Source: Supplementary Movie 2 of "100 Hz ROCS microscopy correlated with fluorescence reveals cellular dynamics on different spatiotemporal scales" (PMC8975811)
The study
The authors develop Rotating Coherent Scattering (ROCS) microscopy, a label-free method in which a laser beam hits the sample obliquely and sweeps through all azimuthal directions within 10 ms while a camera adds up the backscattered light. They test it on several kinds of living cells, at about 160 nm resolution.

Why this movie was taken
It is an example of imaging living immune cells at high speed. It shows two myeloid cells freshly isolated from mouse bone marrow, not activated by any stimulus. There is no fluorescent marker: the false colour (black to red to yellow-white) shows scattered light intensity, so brighter means stronger scattering, not a particular protein. Illumination is described as total internal reflection, which mainly reaches the part of the cell near the coverslip. Single panel. Recorded at 100 Hz; the printed clock runs from 0.00 to 7.96 s over 200 frames, about 0.04 s per frame, so the file seems to be thinned or averaged (unsure which). Scale bar 5 µm.

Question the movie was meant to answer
What can be seen inside and at the edges of unstimulated living myeloid cells over a few seconds, and what, if anything, changes position or brightness?

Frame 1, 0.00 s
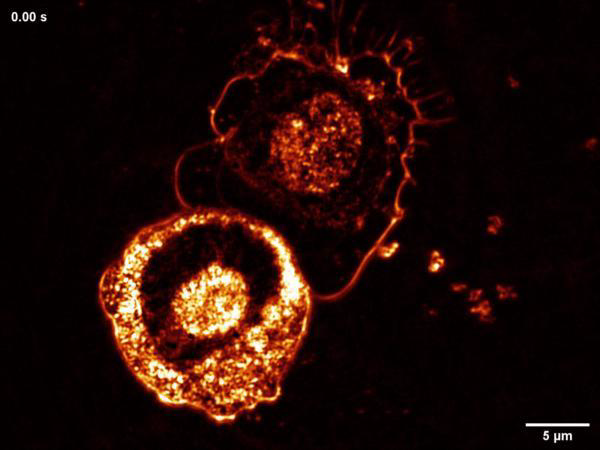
These two living, unstimulated myeloid cells from mouse bone marrow are built to crawl, probe and engulf. Cortical actin shapes their membranes, and their cytoplasm carries granules that can later be secreted or fused with phagosomes. Contrast comes from scattered light near the coverslip, so membrane edges and dense organelles stand out without being molecularly identified. The movie asks which of these structures move within eight seconds, too short for much crawling but long enough for granule jitter, transport and membrane fluctuation.

The lower cell, about 16 µm across, is compact and packed with strongly scattering particles, probably granules and other vesicles, suggesting a granulocyte-lineage cell. Its dark annulus encloses a bright granular core. This could be a ring-shaped nucleus, known in mouse myeloid cells, with cytoplasm filling its hole; alternatively, the core is the nucleus, or the dark zone is poorly illuminated because it sits farther from the glass.

The upper cell looks thinly spread and granule-poor, perhaps monocyte- or macrophage-like, with scatterers concentrated centrally. Thin spikes leave one side of its margin, either filopodia or retraction fibres, while smooth arcs elsewhere suggest membrane under tension between adhesions or broad, thin lobes. The cells abut, but one frame cannot show signalling or motion.

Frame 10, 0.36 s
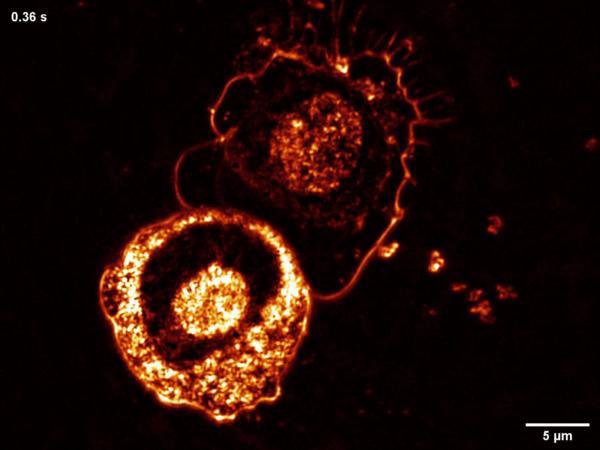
The lower cell's cytoplasm is fluid enough for its granules to keep jostling. Within 0.36 s the grain of the rim and broad lower region loses about half its original pattern, with no shared direction, as expected from thermal motion plus random pushes from the active cytoskeleton. Closely packed granules also interfere in coherent light, so tiny shifts can make spots flicker without real travel. The core is different: it keeps about 95% of its fine pattern, which points to confined or gel-like contents, such as chromatin or tightly packed granules, over freely mixing cytoplasm.

The side bulge is growing. Its margin on the side toward the cell's angular corner moves outward by several tens of nanometres, probably because membrane is peeling from the cortex or pressure is pushing cytoplasm into a bleb-like pocket.

The upper cell looks still only in part. Its central speckle, margin and spikes hold, but inside its thin marginal lobes a few faint particles wander freely, two of them circling each other near a bright, fixed point on the membrane. These lobes therefore contain fluid cytoplasm with mobile vesicles.

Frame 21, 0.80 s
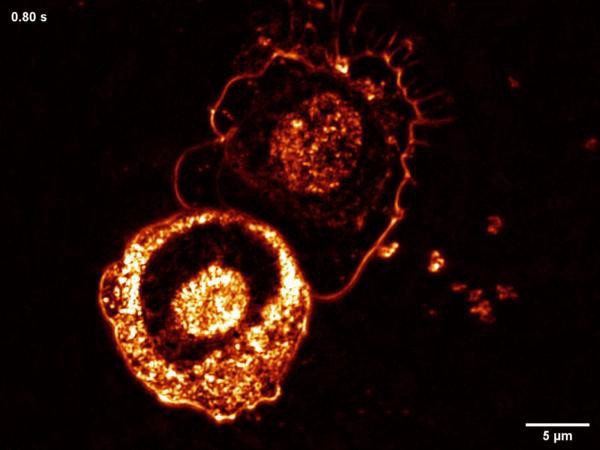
The lower cell's side bulge keeps expanding while its granules mix locally. In these 0.44 s its margin toward the angular corner advances by about 0.1 µm, and the point where the bulge joins the smooth cell edge slides the same way, so the pocket widens at its base. The corner's own membrane and particles stuck to the glass stay fixed, which rules out drift. In other cells, blebs grow when pressure drives cytoplasm under membrane that has come away from the actin cortex (PMC3989058); that is a plausible reading here, but actin is not labelled.

The bulge's sparse dots rearrange repeatedly without a clear change in number. One bright particle behaves differently: from about 0.5 s it sits at a single place roughly half a micrometre inside the outer membrane while its neighbours move, as if tethered or caught in a small cage.

The rim and broad granular region change texture throughout, but no stream forms and the dark annulus keeps its boundary. The core again keeps its pattern, and the upper cell's margin and spikes remain in place.

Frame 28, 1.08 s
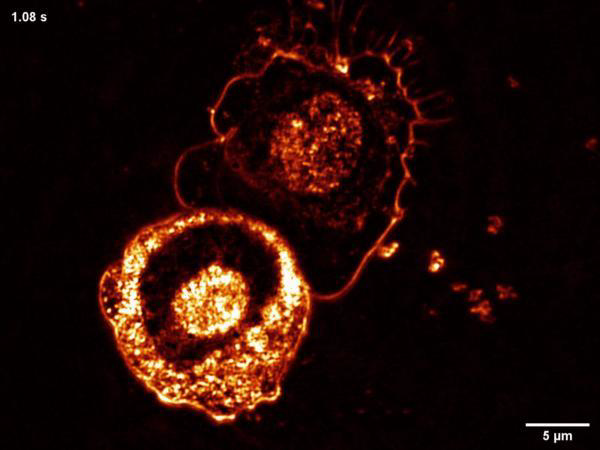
The lower cell's granules keep rattling locally without redistributing. Over 0.28 s the fine grain of the rim and broad granular region changes again, but the dense patches, such as the heavily packed rim near the contact with the upper cell and the clusters between core and rim, stay put. The two are not equally fixed: the clusters near the core keep almost their whole fine pattern, whereas the packed rim keeps its place but reshuffles its grain. Mobile cytoplasm thus surrounds a much stiffer central zone.

The side bulge's dots change arrangement with no real change in number. One bright particle near its outer membrane still holds its place, supporting a local tether or cage. The bulge's margin toward the angular corner is by now about 0.1 to 0.2 µm farther out than at the start, and its advance is slowing.

The core keeps its beaded edge and coarse pattern. The upper cell's margin and spikes hold, while particles inside its thin lobes keep wandering.

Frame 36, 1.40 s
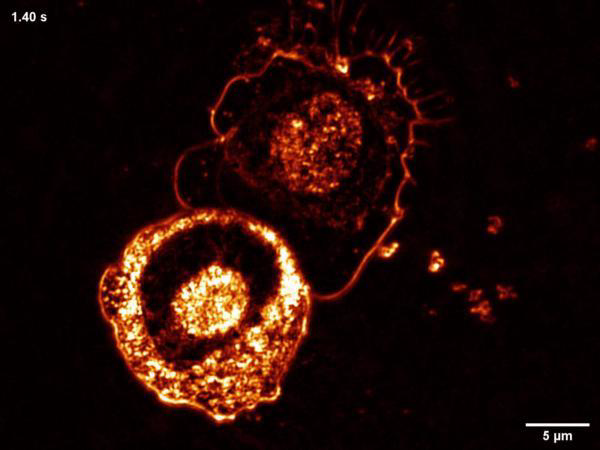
The lower cell's granules continue their caged jostling, and the side bulge behaves like a pocket open to the crowded rim. Its sparse dots rearrange every few hundredths of a second, and by 1.40 s several lie on the side facing the rim, with no sharp boundary separating the two. Granules probably pass back and forth through a loose or incomplete cortical mesh, although movement toward or away from the glass could produce similar changes. The bright particle near the outer membrane is dimmer at 1.40 s but in the same place.

The bulge's outward creep toward the angular corner has nearly stalled in this interval, after about 0.1 to 0.25 µm in all. In other cells, a new actin cortex forming under a bleb's membrane can stop its growth (PMC3989058); this movie cannot show whether that is happening.

Elsewhere, the granules' fine grain changes while the dense patches, dark annulus and core outline persist. The upper cell's central speckle and spikes hold their places, so the membrane there still looks anchored, but faint particles keep moving inside its lobes.

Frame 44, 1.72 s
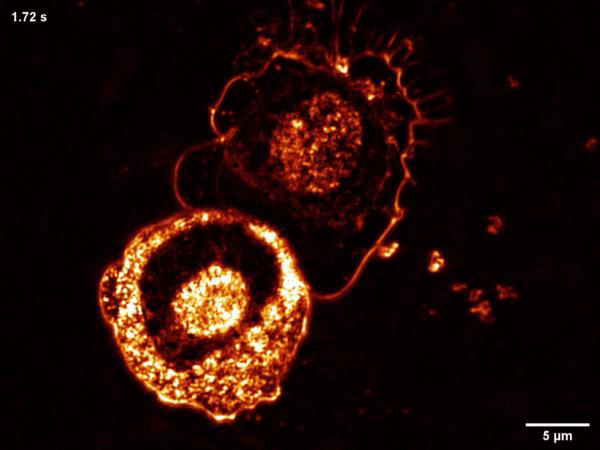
The lower cell's side bulge reshuffles its granules while one of them stays put. Dots spread across the pocket, some close to the outer membrane, and their total number and scattering do not change clearly by 1.72 s. The bright particle near the outer membrane has now held its place for more than a second, moving only about 40 nm to either side, while free neighbours move several times farther in a fraction of that time. A tether to membrane or cortex, or a tight cage, would explain this better than free wandering; with no marker and no stimulus, it should not be called docking for release. Dots toward the rim move in and out of a darker strip, so this boundary is neither sealed nor freely open.

The bulge's margin toward the angular corner creeps out a few tens of nanometres more. In the narrow rim facing the upper cell, a bright spot stands out; granules closely packed in so thin a layer could cause it by position or by interference.

The core's pattern and the upper cell's margin and spikes persist.

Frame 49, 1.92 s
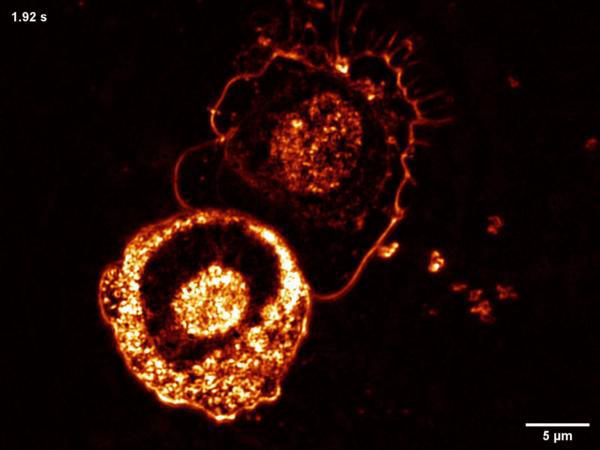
The lower cell's granules remain mobile but caged, and the side bulge reshuffles again within 0.2 s. Several small dots lie across the pocket at 1.92 s, mostly in the half farther from the angular corner, but total scattering in the bulge has not risen, so granules already there have probably just moved sideways or changed height. The bright particle near the outer membrane keeps its place, though it is dimmer at 1.92 s; brightness can change without travel when a granule tilts away from the glass or interferes with a neighbour.

The bulge's margin shows no further advance that can be told from measurement scatter over so short an interval.

The bright spot in the thin rim facing the upper cell flickers at about the same place, so local rearrangement or interference still explains it better than granules leaving for good. The heavily packed rim near the cell contact and the core's beaded edge persist.

The upper cell's margin and spikes hold, while the particles inside its lobes continue to move.

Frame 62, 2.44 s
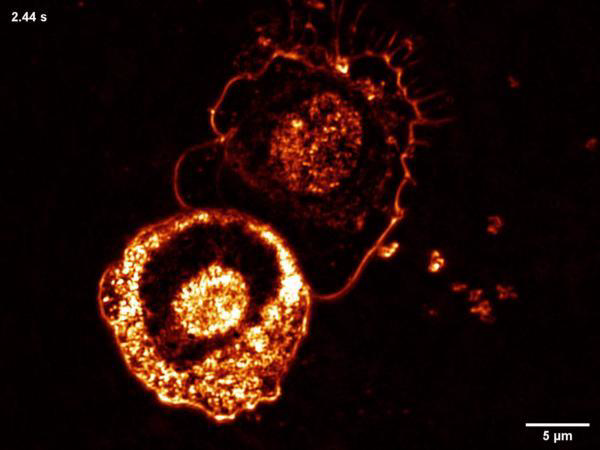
The lower cell's granules keep jostling in their cages, yet none visibly enters the dark annulus. Even as the grain outside it changes, the annulus keeps clean inner and outer boundaries. That exclusion over 2.4 s favours a solid obstacle, such as the proposed ring-shaped nucleus, over freely mixing cytoplasm, though granules lying beyond the reach of the illumination would also be invisible. Faint strands above the core persist across it, possibly nuclear folds or overlying cytoplasm.

The side bulge's dots reshuffle reversibly around the bright particle that stays near the outer membrane. Its margin has gained about 0.2 to 0.3 µm toward the angular corner since the start, most of it in the first second or two, so the pocket probably represents a small bleb now close to its full width.

Just inside the angular corner, a granule-poor space about a micrometre across stands out. It has been dim since early in the movie, so it is a standing feature, and grain merely encroaches on its edges. The corner's membrane holds.

The upper cell's spikes hold, but its rounded lobe beside the lower cell has crept outward by roughly 60 nm.

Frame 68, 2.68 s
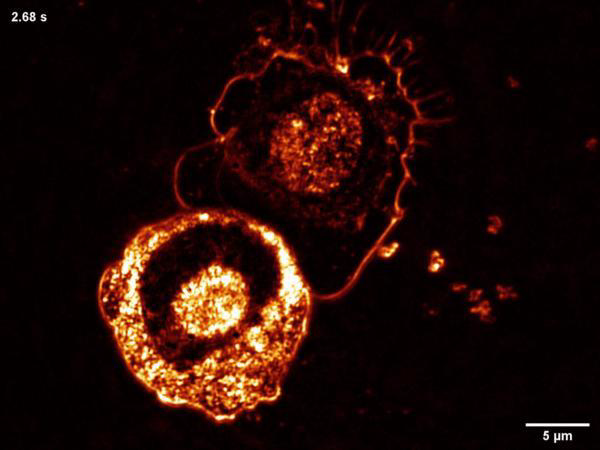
The lower cell's granules keep jostling within their cages, and the side bulge goes through another reversible reshuffle. Dots change position and brightness, but the pocket's total scattering stays the same to 2.68 s, so granules are neither entering nor leaving in bulk. The bright particle near the outer membrane still holds its place, now for about two seconds, and it stays bright. This is the best evidence in the bulge for a granule that something restrains. The bulge's margin has almost stopped advancing.

In the thin rim facing the upper cell, a bright spot flickers at one site while the grain around it changes. Granules confined near the glass or membrane could do this, but so could repeated interference in a tightly packed row; this is too little to call it docking.

The granule-poor space inside the angular corner becomes less distinct as faint grain spreads into it, so it is not a sealed compartment.

The annulus stays clear of granules, and the core's pattern and the upper cell's margin and spikes persist.

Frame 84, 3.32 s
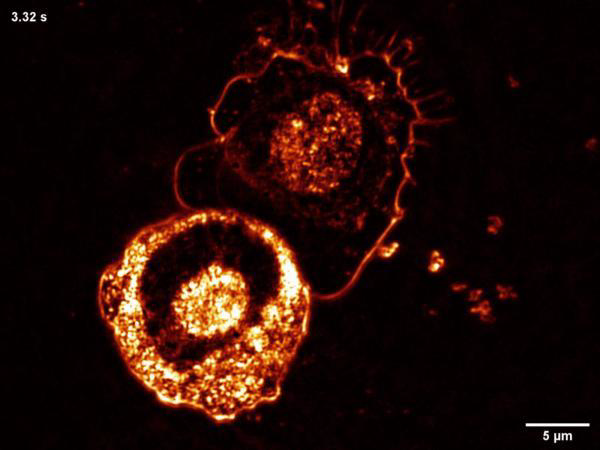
The lower cell's restrained granule is finally released or lost from view. The bright particle that had sat near the side bulge's outer membrane for almost three seconds begins to shift at about 3.2 s and has left its place by 3.32 s, moving among other dots so that it can no longer be followed. Release from a tether, opening of a cage or a rise away from the glass would all look like this; nothing here suggests secretion.

At the same time, scattering grows in the half of the bulge farther from the angular corner, while the rim beside it dims. Granules are probably spreading from the rim into that half, although a change in their height could contribute. The bulge's outline now holds.

The spot in the thin rim facing the upper cell changes shape and brightness but never leaves its site, so scatterers stay confined or keep returning there.

The annulus still excludes granules, and the core keeps both its outline and most of its fine grain. The upper cell's margin and spikes remain in place.

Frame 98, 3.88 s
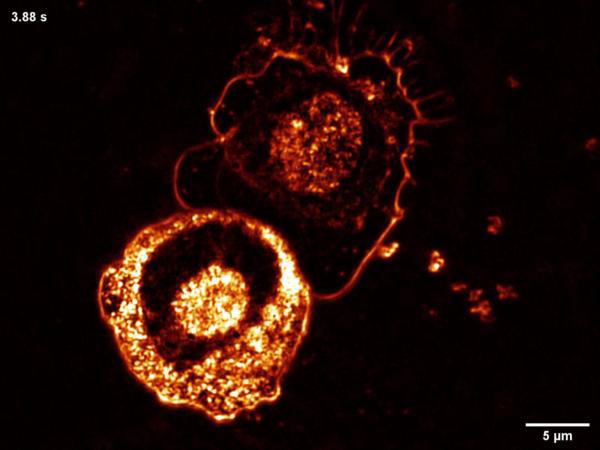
The lower cell's side bulge gains granules, or granule scattering, in the half farther from the angular corner. That half is now about a third brighter than in the first second, while the rim beside it is dimmer than at the start. Granules have probably spread from the rim into the pocket that opened earlier. The half nearer the corner does not share the gain and shows a clear gap at 3.88 s. The bulge's outline holds.

The lower cell's core remains far calmer than its rim: over these 0.56 s it keeps about 94% of its fine pattern, the rim only half. The upper cell's central speckle is steadier still. Slow change in the core fits either chromatin or tightly packed granules, so it does not settle which. Another recording of the same preparation shows several cells with a bright centre inside a dark, often notched zone. That makes the layout common, perhaps because ring-shaped nuclei are frequent in mouse neutrophils (PMC1310526), perhaps because the cells share a shape over the glass.

The upper cell's lobe beside the lower cell has crept out about 60 to 70 nm in all; its spikes hold, and particles keep moving inside its lobes.

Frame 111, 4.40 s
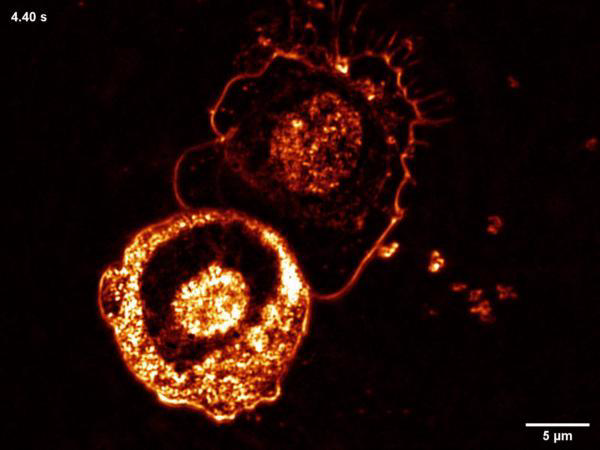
The lower cell's granules keep jostling in their cages, and the granule-poor space beside its angular corner recovers after a partial filling. Faint grain crowds it around 3.9 to 4.1 s, then from about 4.16 s it dims again and remains so to 4.40 s, at the same place as before. A site that grain enters only sparsely and briefly suggests a local cause: perhaps dense cortical actin that keeps most granules out, or membrane that sits slightly off the glass. The corner's outline does not move.

The side bulge again reshuffles. Its dots spread widely at 3.96 s, leave a gap by 4.16 to 4.24 s, and lie mostly toward the rim at 4.40 s. Its far half stays brighter than in the first seconds, so the earlier gain is not just a passing arrangement, and its membrane holds.

Two small dark spots at the annulus's edge below the core stay put amid the flicker, consistent with a stiffer, less mobile annulus. The upper cell's speckle, margin and spikes persist.

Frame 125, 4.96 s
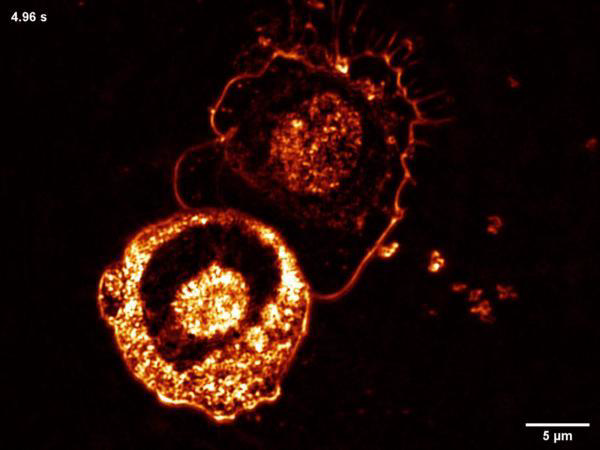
The lower cell's granules keep jostling in their cages, but the most densely packed rim, beside the contact with the upper cell, now looks looser. Its bright patch stays nearly continuous until about 4.76 s, then breaks into separate grains by 4.96 s, while its position holds. Granules probably shifted slightly apart or away from the glass, since even small changes in spacing alter interference in so crowded a layer. This softens my description of that patch as fixed: its location persists, its internal packing does not.

In the side bulge, dots gather in the half farther from the cell's angular corner, leaving the other half mostly dark from about 4.60 s. A similar gap appeared at 3.88 s, so something there, perhaps denser actin or membrane lifted off the glass, may keep granules out or hidden. Random wandering could also do this, and the bulge's membrane stays put.

The two dark spots below the core persist, as do the upper cell's margin and spikes.

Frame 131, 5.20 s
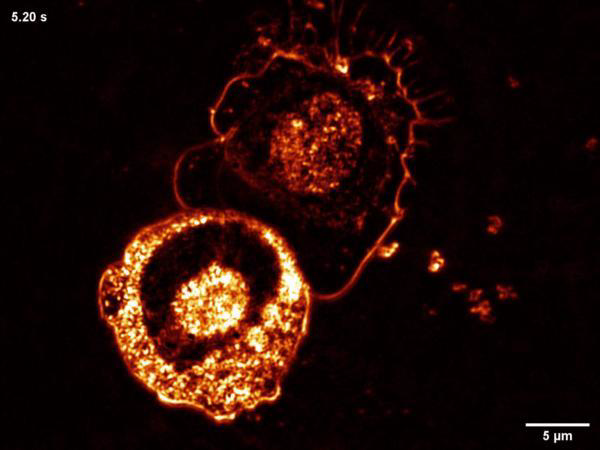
The lower cell's granules remain caged, and its crowded rim beside the upper cell has already regained its dense appearance. The patch merges again by about 5.00 s and is still largely continuous at 5.20 s, so the loosening I described at 4.96 s was a momentary flicker in granule spacing or interference, not a lasting change in packing.

The side bulge keeps its uneven layout: granules crowd the half farther from the angular corner, while the other half stays mostly dark, now for about 0.6 s. That is longer than most arrangements in this pocket, which modestly favours a local obstacle or membrane lifted off the glass. Yet a few small dots show inside the gap by 5.12 to 5.20 s, so any barrier is incomplete, and slow wandering of a few granules could still explain it. The bulge's membrane does not move.

The annulus stays clear, and the upper cell's speckle, margin and spikes hold.

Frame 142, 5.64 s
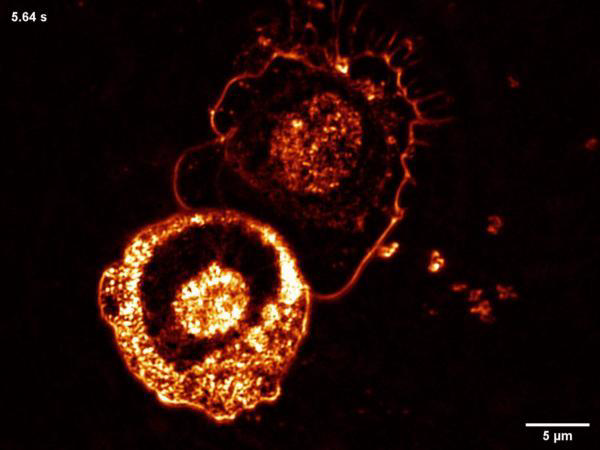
The lower cell's granules keep jostling in their cages, but the gap in its side bulge is proving longer-lived than the usual reshuffles. The half nearer the angular corner stays mostly dark through 5.64 s, about a second in all, while dots in the other half keep rearranging. Wandering granules would be expected to refill so small a space in that time, so this further favours something local, probably a patch of dense actin, a weakly scattering vacuole or membrane lifted off the glass. The bulge's membrane has not moved.

The crowded rim beside the upper cell stays merged and looks more solid from about 5.44 s, supporting my reading that its loosening at 4.96 s was brief. In the thin rim, the recurring bright spot becomes prominent from 5.44 to 5.64 s while the grain beside it dims. Its return to the same site suggests scatterers confined or repeatedly gathering there, but interference within a packed row could do the same, and nothing shows docking.

The annulus and the upper cell's margin and spikes hold.

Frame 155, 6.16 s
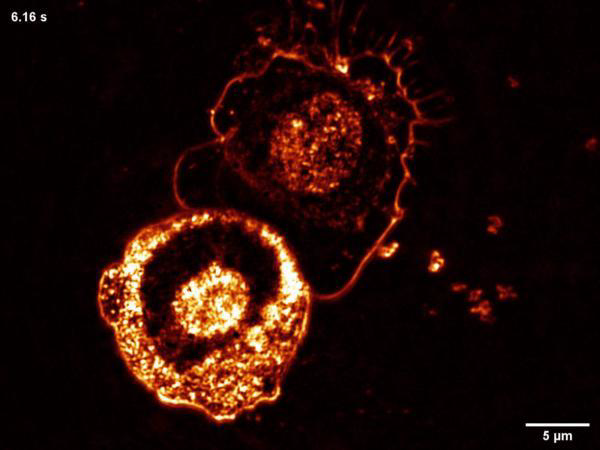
The lower cell's granules re-enter the part of the side bulge that had stayed dark. From about 5.72 to 5.80 s a few dots appear in the half nearer the angular corner, and by 5.92 to 6.16 s well-separated dots lie across most of the pocket. Its membrane stays put. I leaned too far toward a lasting obstacle or vacuole there: slow wandering of a few granules, or their movement toward and away from the glass, can explain a gap of about a second.

The granule-poor space inside the angular corner does the opposite. It holds some grain near 5.5 s, darkens from about 5.7 s and is clearer to 6.16 s than at any earlier time. Its persistence at this site strengthens the case for a local cause, such as dense cortical actin or a small vacuole, although the corner's outline does not move.

The annulus stays clear, and the upper cell's speckle and spikes hold. Inside one of its lobes a single particle brightens from 6.12 s near the fixed bright point on the membrane, probably by coming closer to the glass.

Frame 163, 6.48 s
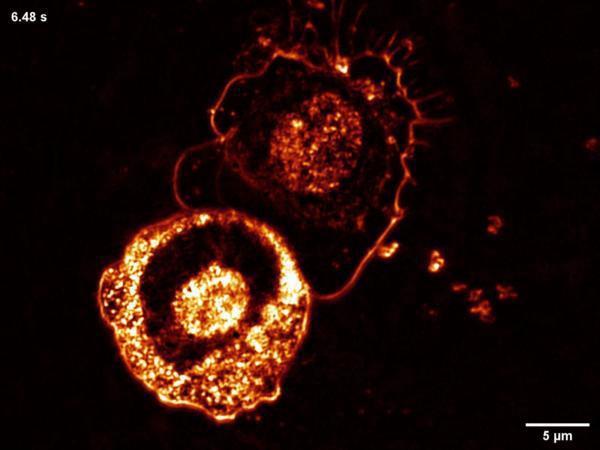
The lower cell's side bulge takes more granules into the half nearer its angular corner. Both halves are occupied by 6.48 s, and as that half brightens, the stretch of rim beside it dims, as if granules had moved from one to the other. A change of height relative to the glass could contribute, but the paired change favours exchange between rim and pocket over a fixed obstacle. The bulge's outline shifts by no more than a few tens of nanometres.

The space inside the angular corner stays nearly empty throughout. Grain at its inner edge changes, but none fills it, and the corner's membrane stays put. Granules crowd up to this spot without occupying it, so a small clear vacuole or a dense actin patch remains possible, as does membrane lifted slightly off the glass.

The crowded rim beside the upper cell breaks briefly into separate grains near 6.36 to 6.40 s and has merged again by 6.48 s, a second short-lived loosening like that at 4.96 s. The annulus stays clear, and the upper cell's speckle, margin and spikes hold.

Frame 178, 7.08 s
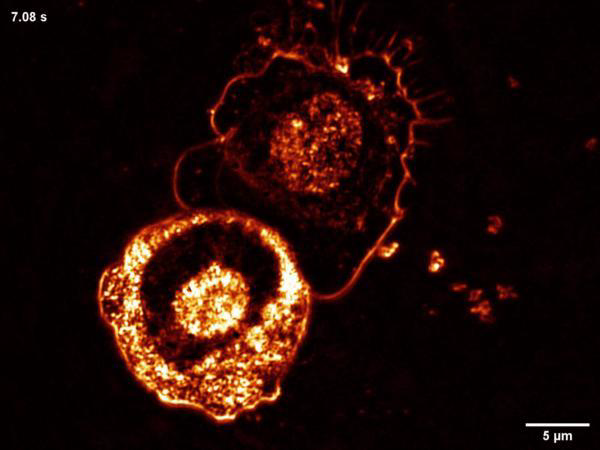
The lower cell's granules keep jostling in their cages, and a thinly populated part of its side bulge clears again. Dots lie across most of the pocket until about 6.68 s; from about 6.80 s the half nearer the angular corner darkens, and by 7.08 s the remaining granules sit mainly in the other half. The same half emptied at 3.88 s and for about a second from 4.60 s. Random wandering should not favour one side, so I may have dismissed a local influence too readily: perhaps a patchy actin mesh, or membrane slightly off the glass, makes granules there scarcer or harder to see without excluding them. This half also lies next to the margin that moved outward in the first two seconds, so it may be the newest and least occupied part of the pocket.

The space inside the angular corner stays nearly empty, now for more than a second. Neither membrane moves.

The annulus stays clear, and the upper cell's speckle, margin and spikes hold.

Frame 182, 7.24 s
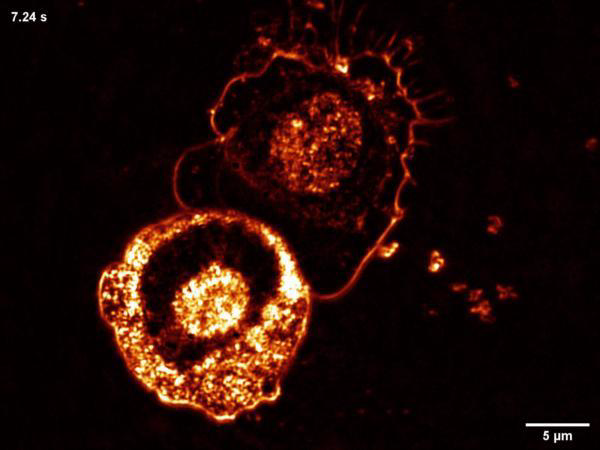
The lower cell's granules keep jostling in their cages, while the space inside its angular corner stays sharply defined. It has been nearly empty for about a second and a half, and by 7.24 s it is a rounded area roughly 1 µm across, edged by grain on its inner side, while the corner's membrane stays put. A small clear vacuole would look like this, and grain that dimmed the space earlier could have lain above or below it. A region of cytoplasm that granules enter only rarely, for instance behind dense actin, remains possible.

The side bulge regains granules or granule scattering within 0.16 s. Dots reappear in its sparser half by about 7.16 s, and by 7.24 s they are densest in the other half and toward the rim. The imbalance is thus partial, and the pocket's outline does not grow.

The annulus stays clear, and the upper cell's speckle, margin and spikes hold.

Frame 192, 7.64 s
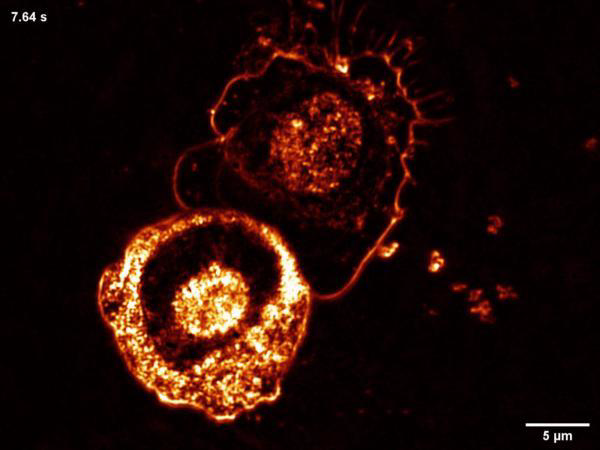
The lower cell's granules keep jostling in their cages, and a faint particle appears inside the otherwise empty space at its angular corner. The space is clear until about 7.36 s; by 7.44 s a small dot lies within it, and faint grain remains to 7.64 s. The space brightens slightly but does not close, and the corner's membrane holds. A particle seen inside suggests cytoplasm that granules can enter, and weakens the idea of a sealed vacuole, unless the particle lies above or below one.

The side bulge reshuffles as well: a gap opens by 7.32 s, bright dots return around 7.52 s, and by 7.64 s they are again sparser in the half nearer the angular corner. That repeats the earlier bias without lasting exclusion, and its outline does not grow.

The annulus stays clear, and the upper cell's speckle, margin and spikes hold, while particles keep wandering inside its lobes.

